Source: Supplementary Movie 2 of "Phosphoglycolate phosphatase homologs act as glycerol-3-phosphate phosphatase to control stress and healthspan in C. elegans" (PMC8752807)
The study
The authors delete or overexpress the worm's pgph genes, homologs of a mammalian enzyme that hydrolyses glycerol-3-phosphate to glycerol, and test metabolism, stress responses, lifespan and movement with age, on normal plates and on plates with 2% glucose.

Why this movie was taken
It is a representative locomotion recording from the ageing assays, made alongside the lifespan assays (20 °C). It shows a day 9 animal of transgenic line pgph-2 oe1, which overexpresses pgph-2, on a standard NGM plate without added glucose. Movie 1 is the matching control; Movies 3 and 4 show two other overexpressing lines. Single greyscale view from a worm tracking system; no fluorescent marker is shown. The methods say worms were filmed for 30 s and scored for body bends per second, speed and peristaltic speed. This file has 235 frames; no clock or scale bar is visible in the frames supplied, and the frame interval is not stated.

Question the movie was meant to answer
How does a day 9 worm overexpressing pgph-2 move on a normal plate, in body bending and travel?

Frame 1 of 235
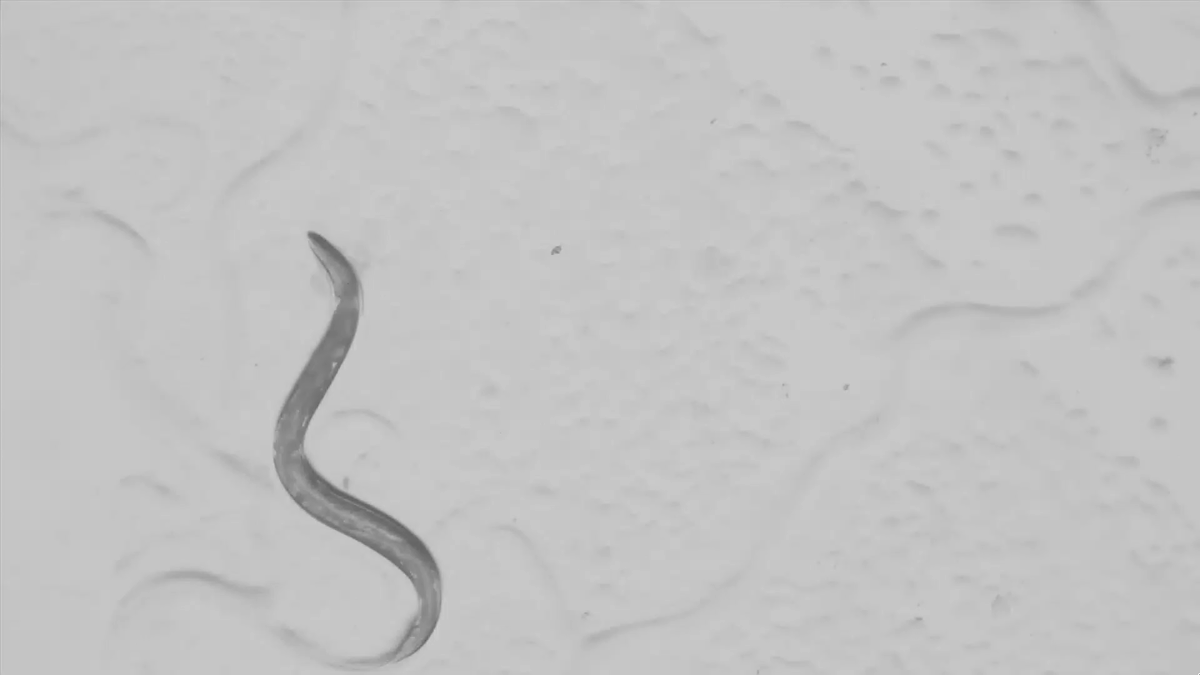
A crawling C. elegans moves by passing dorsoventral bends along its body. Cholinergic motor neurons excite body-wall muscle on one side while GABAergic neurons relax the opposite side, and B-type motor neurons sense each bend and induce the same bend just behind it (PMC5780042), which carries the wave tailward during forward crawling. The muscles pull on a pressurised, cuticle-covered body lying on its side, and the agar resists sideways slip, so the wave becomes thrust. In ageing worms, transmitter release from motor neurons falls from about day 7, whereas muscle function first shows deficits between days 11 and 15 (PMC3895751), slowing this cycle. This animal, at day 9, overexpresses PGPH-2, which is expected to draw glycerol-3-phosphate away from lipid synthesis and other uses towards glycerol; the recording asks how well its bending and travel persist.

The worm now holds a coordinated crawling posture, with smooth alternating bends behind the head, at midbody and near the tail. The head is probably the end where a paler pharyngeal region gives way to the darker, granular intestine; the opposite end curls round and narrows, but it meets a groove in the agar that makes the tail tip hard to place. The neuromuscular system can therefore still form a full-body wave, with no limp or kinked segment. Sinuous grooves in the agar record earlier crawling, though not necessarily by this worm, and smeared material already lies beside the neck. One frame cannot show whether the wave is travelling, or how fast.

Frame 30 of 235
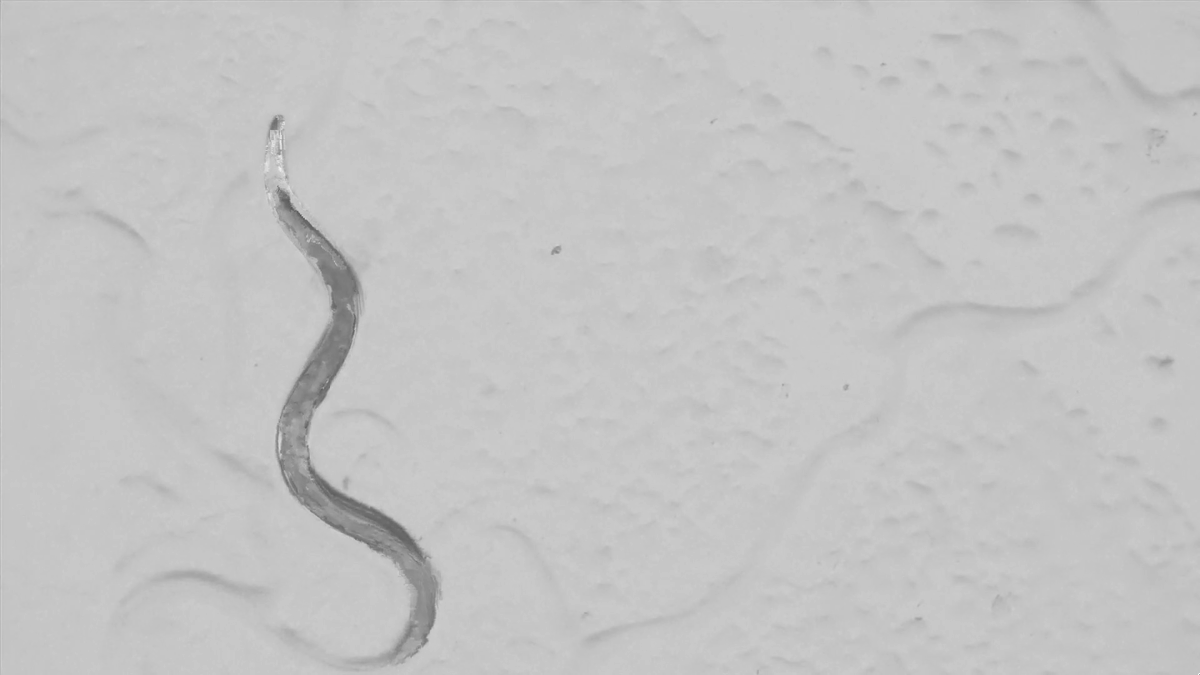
The worm is crawling forward, which confirms the head end. Its head tip now lies about a fifth of a body length ahead of its first position, after leaning to one side near frame 14 and then swinging back to reach ahead. Head motor circuits probably make these swings as they probe the agar and set each new bend.

More than half of that advance appears within the first two or three frames, far faster than the worm moves afterward. The first frame therefore probably comes from an earlier moment, and only the rest, a little under a tenth of a body length, was made during this interval. That is a modest, apparently unhurried advance, though speed cannot be stated without the frame interval.

Only the head is renewed here; its patchy brightness and the unchanged body behind it are encoding effects, with the first frame's outline held over. This interval therefore cannot show whether bends stay fixed on the agar, whether they pass back along the body, or whether the tail follows. I would not read pharyngeal anatomy from the patchy head, nor attribute the pace to PGPH-2 or age.

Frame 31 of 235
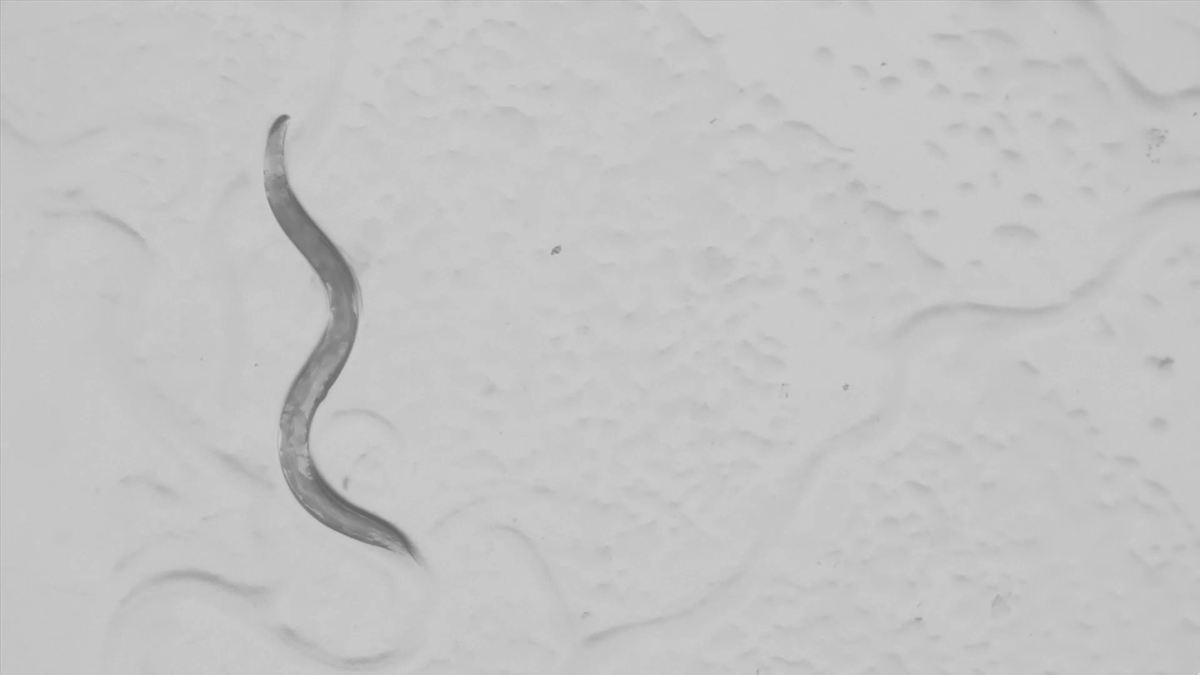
The worm keeps crawling forward and barely advances over this one frame: its head tip holds almost the same place on the agar. The rear of the body seems to vanish, leaving a shallow groove along the old tail curve. No worm can retract that far in one frame, so the curled tail in frame 30 was a leftover image of ground the tail had already left.

With the whole body redrawn, the tail proves to have followed its own track by about a fifth of a body length since the first frame, matching the head's advance. The bends behind the neck and at midbody lie on nearly the same ground as in the first frame. Bends have therefore passed rearward along the animal with little slip, while the tail followed the path of the segments ahead, so muscle work became travel. Ventral cord motor neurons and stretch feedback probably pass each bend back.

The smooth, tapered body shows coordinated bending reaching the posterior muscles. The paler front probably is the pharyngeal region, ahead of the darker intestine.

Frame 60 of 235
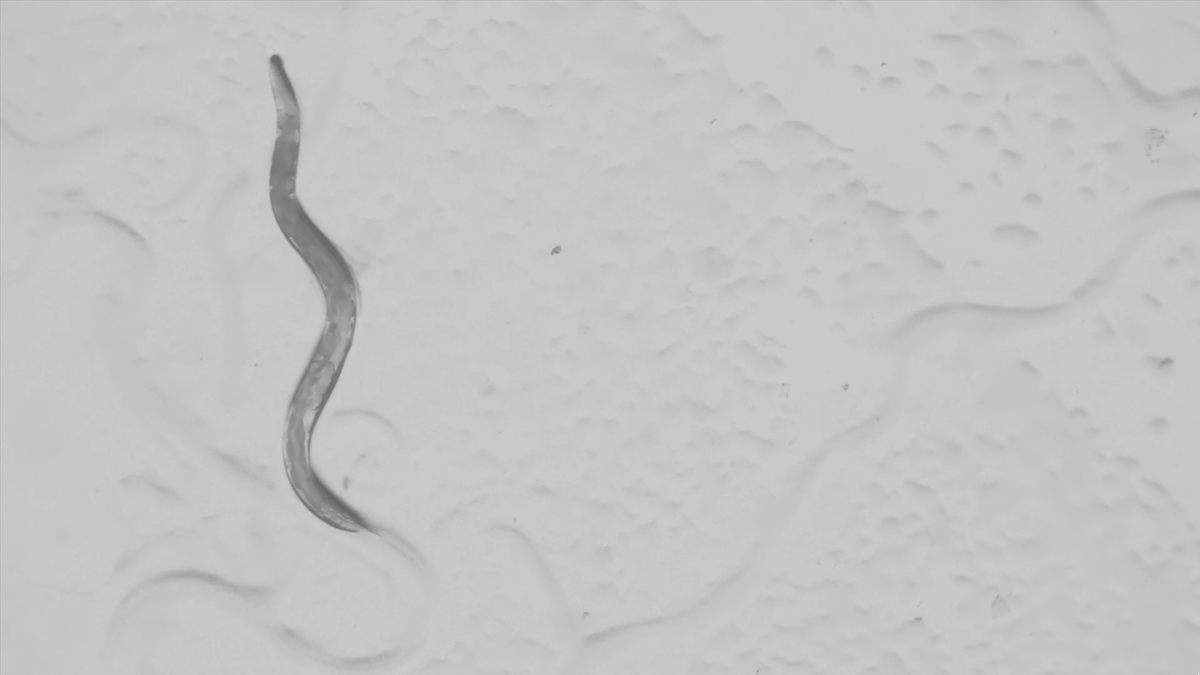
The worm keeps crawling forward and starts a new bend. Its head first curves to one side, then swings across to the other, so the neck takes on a curvature opposite to the bend behind it. Head muscles on the two sides have probably exchanged contraction and relaxation. The older bends stay nearly in place on the agar while tissue feeds through them, and the tail withdraws along its track about as far as the head advances, a little under a tenth of a body length.

Travel is uneven: between about frames 43 and 55 the body slows to half its pace or less while the head tip still flexes, then speeds up again. Head movement can therefore continue without matching propulsion, perhaps because the motor drive to the body briefly weakens. Ordinary foraging pauses could look the same, so neither age nor PGPH-2 can be credited.

Apparent body length stays about the same, supporting the reading that the extra tail was a leftover image. The pale front moves with the head, strengthening its identification as the pharyngeal region.

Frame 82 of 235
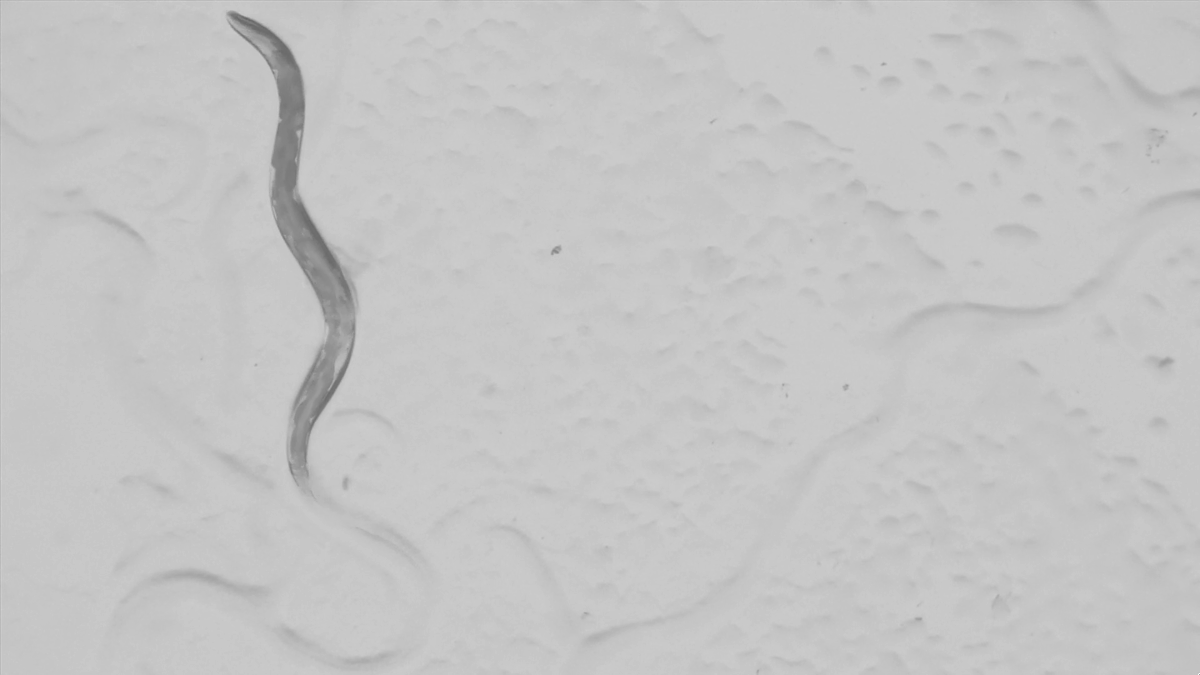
The worm keeps crawling forward and deepens the bend begun at its neck. The head leans to one side, briefly straightens while the front moves ahead, then turns strongly back to that side, leaving a full curve behind it. Head and neck muscles on the inside of the curve are probably contracting more strongly while their opposite partners relax. The midbody bends hold their places on the agar as tissue feeds through them, and the tail has nearly left the hindmost bend. A wave is therefore being renewed at the front as an older one runs out behind.

The tail follows its track by roughly a tenth of a body length, slowly at first and faster toward the end, without the earlier mid-interval slowing. That makes a brief lull likelier than a lasting failure of motor drive, though this movie alone cannot isolate PGPH-2's effect.

The front is now less distinctly pale, weakening its identification as pharynx.

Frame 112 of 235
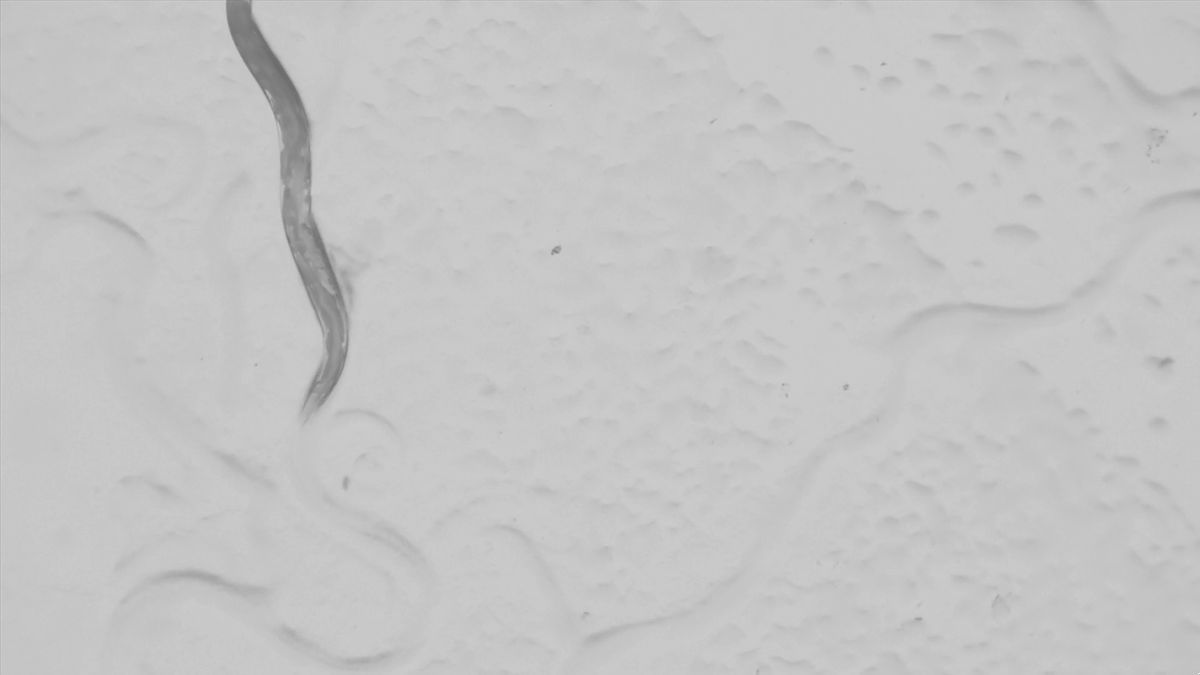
The worm keeps crawling forward, and its tail finishes leaving the hindmost bend, completing that wave's exit from the body. The tail tip withdraws along its track by roughly an eighth of a body length, fairly steadily apart from a brief slowing late on. Propulsion is therefore still reaching the rear, with no reversal. The head soon passes out of view, so new head bends and total advance can no longer be followed.

The remaining bends keep their depth at first. Toward the end, one of them, in the middle of the visible body, loses about two-fifths of its curvature, while the opposite bends ahead of and behind it stay well curved. As it opens, the posterior flank pulls sideways out of its groove and the bend behind drifts tailward. This qualifies the earlier picture of almost slip-free feeding, because some slip now accompanies travel. Loss at one bend points to contraction fading locally on its inner side rather than to a general straightening, though weaker agar grip there could look the same. One brief flattening is not evidence of ageing or a PGPH-2 effect.

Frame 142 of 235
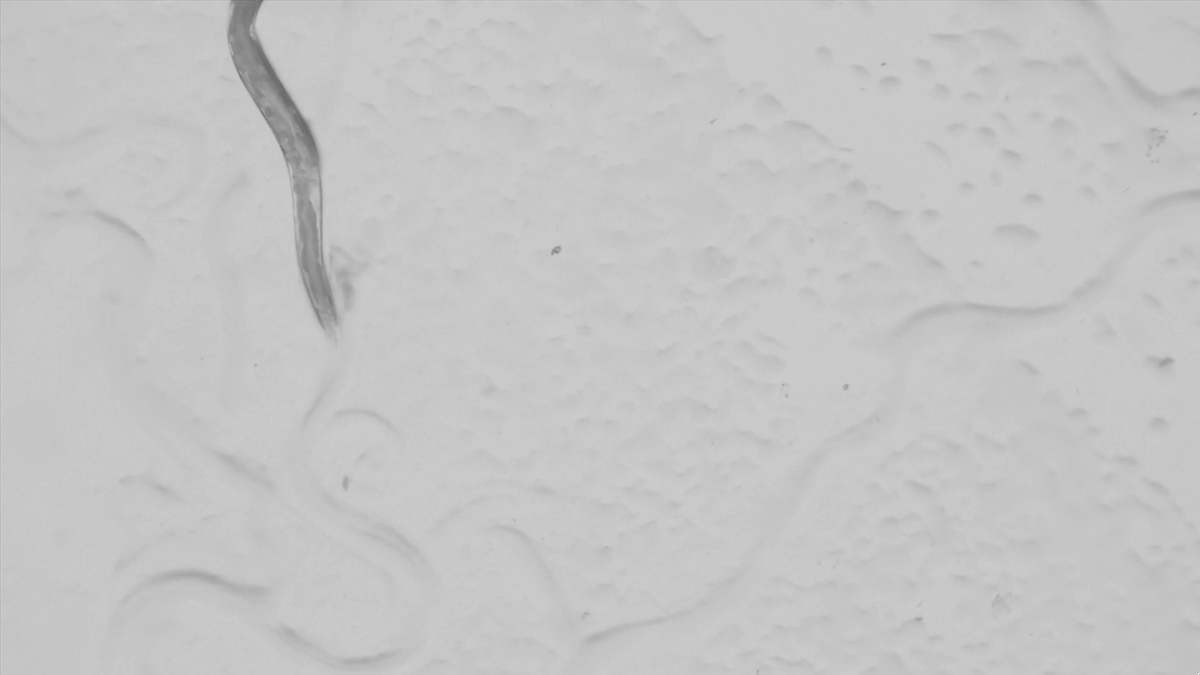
The worm keeps crawling forward as another bend leaves through its tail. The tail tip draws along its groove by roughly a seventh of a body length, fairly steadily and with no reversal. The hind body was still curved, but it straightens as the curve reaches the tail, leaving the bend's trace in the agar behind. Contraction on the inside of this bend has probably ended there as the wave ran out.

The next bend forward, which had begun to flatten, is now shallow, and its centre slides back over the agar by more than half of the tail's advance. This bend is being carried largely with the moving body's wave rather than gripping one spot, so it adds little thrust. The bend ahead of it stays deeper and drifts back by less than a third of the tail's advance, and curvature sharpens again where the body crosses the edge of view. The flattening was therefore confined to one bend, not a general loss of bending, and fresh bends are still arriving from the unseen front. Poor local grip or a weak contraction in that one wave could explain it. Neither PGPH-2 nor age can be assigned as the cause.

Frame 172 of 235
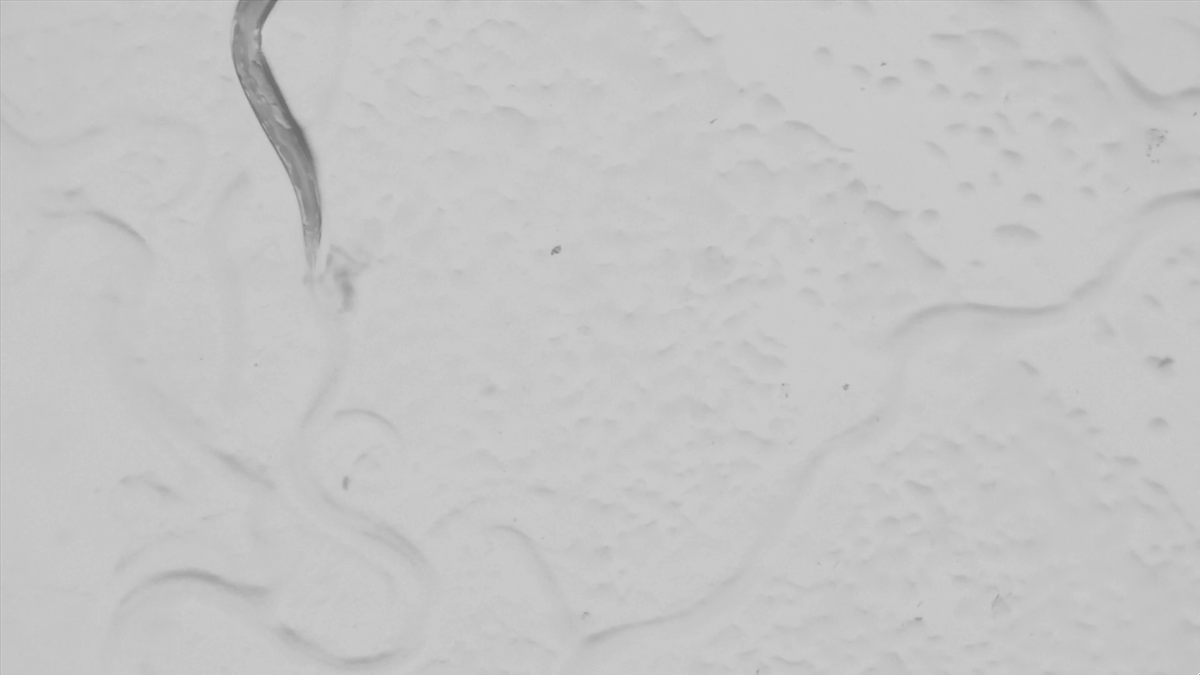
The worm is still crawling forward, the shallow bend has run out through the tail, and the opposite bend behind the view's edge has now reached the hindmost body. The tail tip withdraws at a nearly even pace, by roughly an eighth of a body length, similar to the previous interval. It changes from trailing toward one side to pointing slightly toward the other as one curvature replaces the other. Excitation has therefore probably alternated between dorsal and ventral muscle even in the hindmost body, though passive following of the track could contribute. The weakened wave was thus passed on rather than blocked, but at low depth.

Farther forward, the bend at the edge of view becomes more complete as the body curves back the other way. Both remaining bends drift somewhat tailward over the agar, by around a fifth to a quarter of the tail's advance. Moderate slip thus persists without stopping travel, making a momentary loss of grip a less likely explanation for it. The steady pace argues against progressive fatigue in this stretch, but says nothing specific about PGPH-2.

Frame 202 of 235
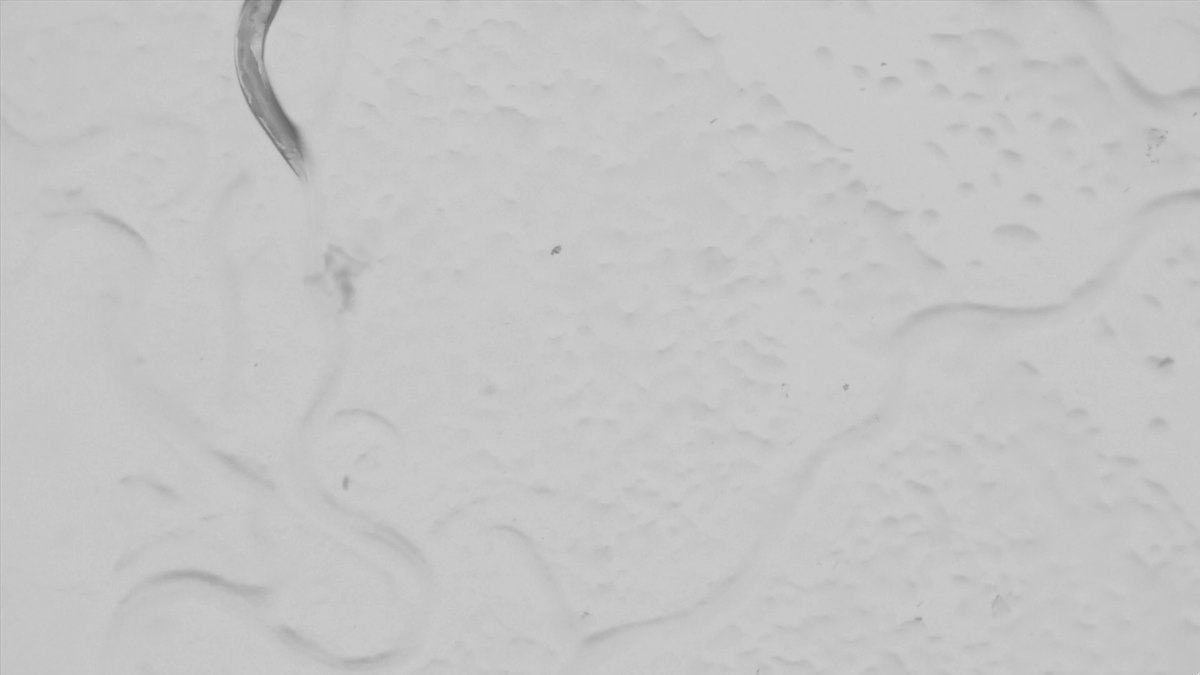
The worm keeps crawling forward, but its travel slows as another bend runs out through the tail. The bend that had just reached the hindmost body is now gone, leaving that region nearly straight, and the tail tip again trails toward the side it pointed to before the last swing. Contraction on the inside of that bend has probably ended, so posterior muscle still completes the cycle.

The tail withdraws by roughly an eighth of a body length, but covers nearly three-fifths of this in the first half and is slowest at the end. This qualifies the previous note's argument from steady pace against fatigue. Weaker motor drive, a foraging pause or a turn by the unseen front could all slow the rear. The remaining bend stays well curved and drifts tailward by about a fifth of the tail's advance, much as before, so increased slip is a less likely cause. One slowing episode cannot separate age from PGPH-2.

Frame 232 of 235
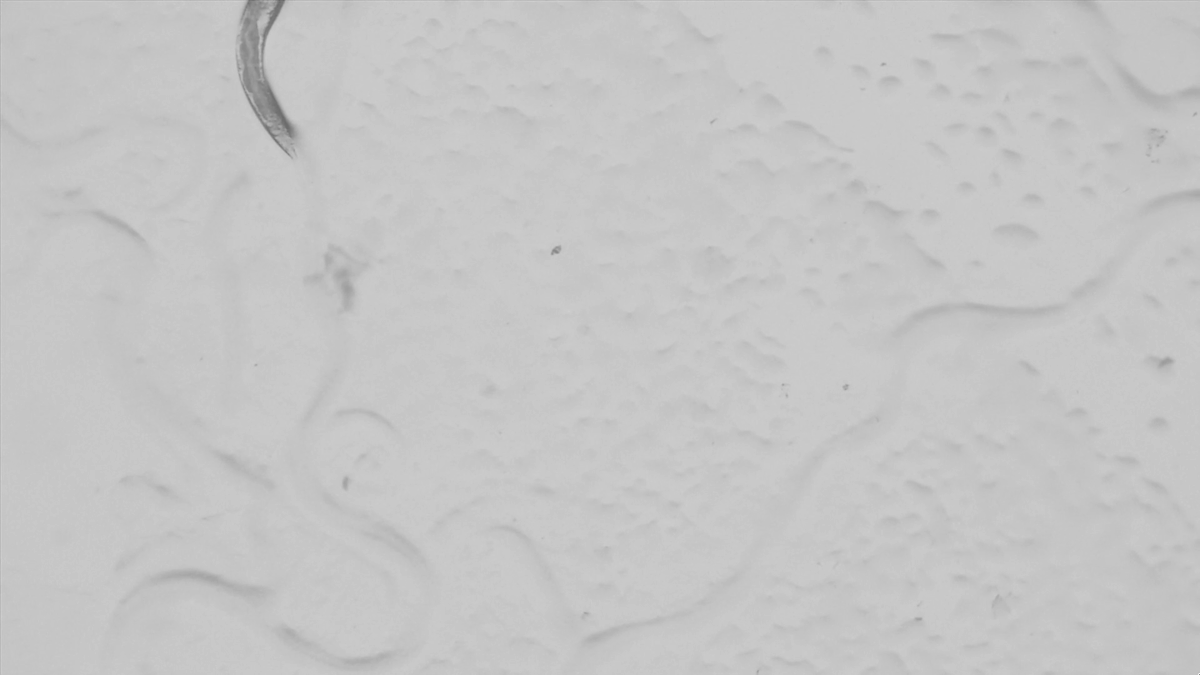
The worm's forward crawl slows to a stop. Its tail draws in along the groove by roughly a twentieth of a body length, almost all of it by about frame 214, and then the tip holds still with no reversal. The remaining visible bend neither flattens nor slides over the agar. The short advance brings the curve into the hindmost body, but the curve does not run out through the tail as earlier ones did.

A stopped wave with its curvature kept suggests that the muscles hold their tone while rearward propagation pauses, rather than collapse or slip. In other work, the stop neuron RIS halts crawling in this way, freezing posture while muscle tone persists (PMC6736843); a drop in forward command drive to the ventral cord motor neurons is another possibility, as in an ordinary pause or before a reversal. Nothing here reports either neuron's activity. Fatigue is also possible, and the head is out of view. The earlier slowing reversed, but the recording ends too soon to show recovery here.

Overall, this day 9 worm sustains coordinated forward bending with uneven travel. Whether PGPH-2 preserves it requires the control and measured rates.

